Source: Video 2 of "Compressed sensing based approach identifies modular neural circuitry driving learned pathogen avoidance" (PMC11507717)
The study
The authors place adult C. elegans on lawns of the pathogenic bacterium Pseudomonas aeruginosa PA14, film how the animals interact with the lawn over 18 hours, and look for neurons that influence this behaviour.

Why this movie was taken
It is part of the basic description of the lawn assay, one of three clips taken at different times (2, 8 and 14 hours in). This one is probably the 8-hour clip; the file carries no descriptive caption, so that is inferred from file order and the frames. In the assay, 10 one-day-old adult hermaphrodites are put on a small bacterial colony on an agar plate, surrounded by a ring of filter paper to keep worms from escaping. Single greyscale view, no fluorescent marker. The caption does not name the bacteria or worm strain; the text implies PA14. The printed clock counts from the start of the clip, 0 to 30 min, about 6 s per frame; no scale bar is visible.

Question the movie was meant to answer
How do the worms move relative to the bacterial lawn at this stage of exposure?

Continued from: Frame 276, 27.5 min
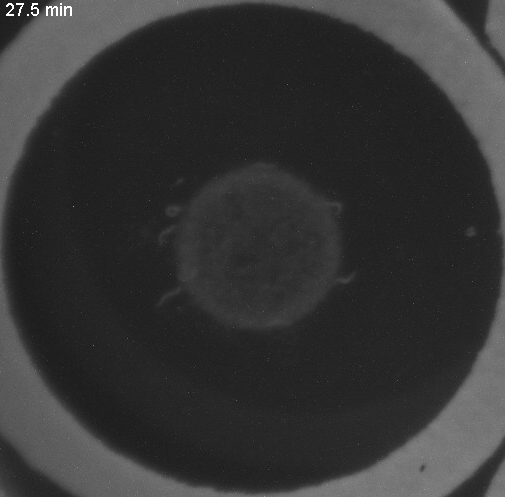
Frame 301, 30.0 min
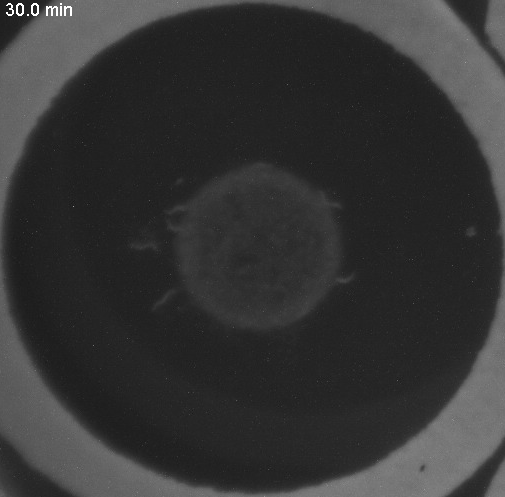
The edge keeps recycling worms to the end: one of the pair of recent leavers turns back as the other wanders out, and a third emerges beside them. The coiled leaver opens by 27.9 min, reaches the rim, and by 28.3 lies straight with its inner end in it. The curved one moves outward. From the rim below, another body swells out by 27.9, extends toward it and touches it at about 28.4. By 28.8 one worm is left outside and a short end projects from the rim, so probably the third re-entered, although the two could have swapped.

The outside worm bends sharply by 29.6, then straightens, its far end more than one and a half body lengths from the lawn. Whether that starts real departure cannot be known.

The companion leaver slips slightly off the rim, while the opposite visitor and upper-perimeter worm barely move. At 30.0 min about seven worms are outside or straddling the margin and the remaining two lie within the rim. At the start five were spread through the lawn, so the population has shifted to the edge without dispersing. Local, reversible edge exchange with an empty centre fits early avoidance, but cannot separate pathogen sensing from oxygen or food cues.

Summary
Adult C. elegans must balance feeding on a bacterial lawn, presumably PA14, against infection risk. In other work, food texture slows and retains worms [PMC4872038], while gut infection and bloating promote avoidance, partly through altered oxygen preference [PMC6884406]. At 0.0 min five worms lay inside and four outside. One outside worm returned to the rim by 3.1 min and settled there. Another abandoned an entry at the lower margin, crawled about two body lengths away by 7.6 min, reversed, coiled, and ran back to the rim by 8.8. Residents left by 11.4 and about 14 min but stayed nearby, and one of them returned to the rim around 15. Another worm emerged at 17.2, and one of the pair there re-entered at 21.7. From 22 to 24 min worms emerged, hooked, followed the margin and sank back, including a vigorous exit at 22.6 that reverted to edge residence by 24.1. Two more emerged from neighbouring rim positions by 27.5. Fast runs argue against general paralysis. Meanwhile the interior emptied: about three worms were well inside for most of the first 18 min, two around 19 min, and none after about 27. At 30.0 min about seven worms were outside or straddling the margin and two lay within the rim.

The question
Largely answered for this clip. Worms move in and out of the lawn by local, reversible excursions concentrated at its edge; leavers probe, turn, follow the margin or return, and over 30 min the population drains from the interior to the rim and the agar just outside. Excursions vary in length: some returns took under two minutes, but from 11.4 min at least one worm was always outside near the first exit. No worm reached the filter paper, and the outside worms stayed within about three body lengths. The sequences at 6.5–8.8, 10.0–11.8, 14.3–15.5, 19.4–21.7 and 22.2–24.1 min show this best, with the 30.0 min frame showing edge occupancy. The study's companion clips place it in order: at 2 h nearly all worms are inside the lawn, and at 14 h nearly all are on bare agar, many farther out than here. Overlapping bodies at the rim hide identities, so individual crossing rates are uncertain. Without a harmless-bacteria control, the clip cannot show that the movement is pathogen avoidance. On small harmless lawns worms also prefer the dense edge and poke their heads out, but leave only rarely and usually return within 1–2 min [PMC10752585].

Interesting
1. The interior empties before the worms disperse. Five were spread through the lawn at 0.0 min; the last body reaching well inside was seen at about 23.5 min, and none was there at 30.0. Confidence is high for the shift and low for its cause: rising toxicity, oxygen depletion at the centre or food preference could all act. Tracking worms on PA14, harmless bacteria and avirulent PA14 would test this.

2. Several worms keep one end at the rim and the rest on agar, as at 12.8 and 30.0 min. They may feed or sense with the head while the body stays outside, or have stalled while leaving. The posture is clear, but its function is a guess. Higher magnification would show head position and pharyngeal pumping; changing ambient oxygen would test that cue.

3. Exits and returns recur at a few rim sites where several worms lie together, and the opposite visitor repeatedly touches nearly the same stretch. Local bacterial density, worm-made tracks or contact could cause this, or merely limited travel. Confidence is moderate for the recurrence, low for the cause. Crossing maps from single worms and groups, plus fluorescent bacteria to reveal tracks, could separate these.

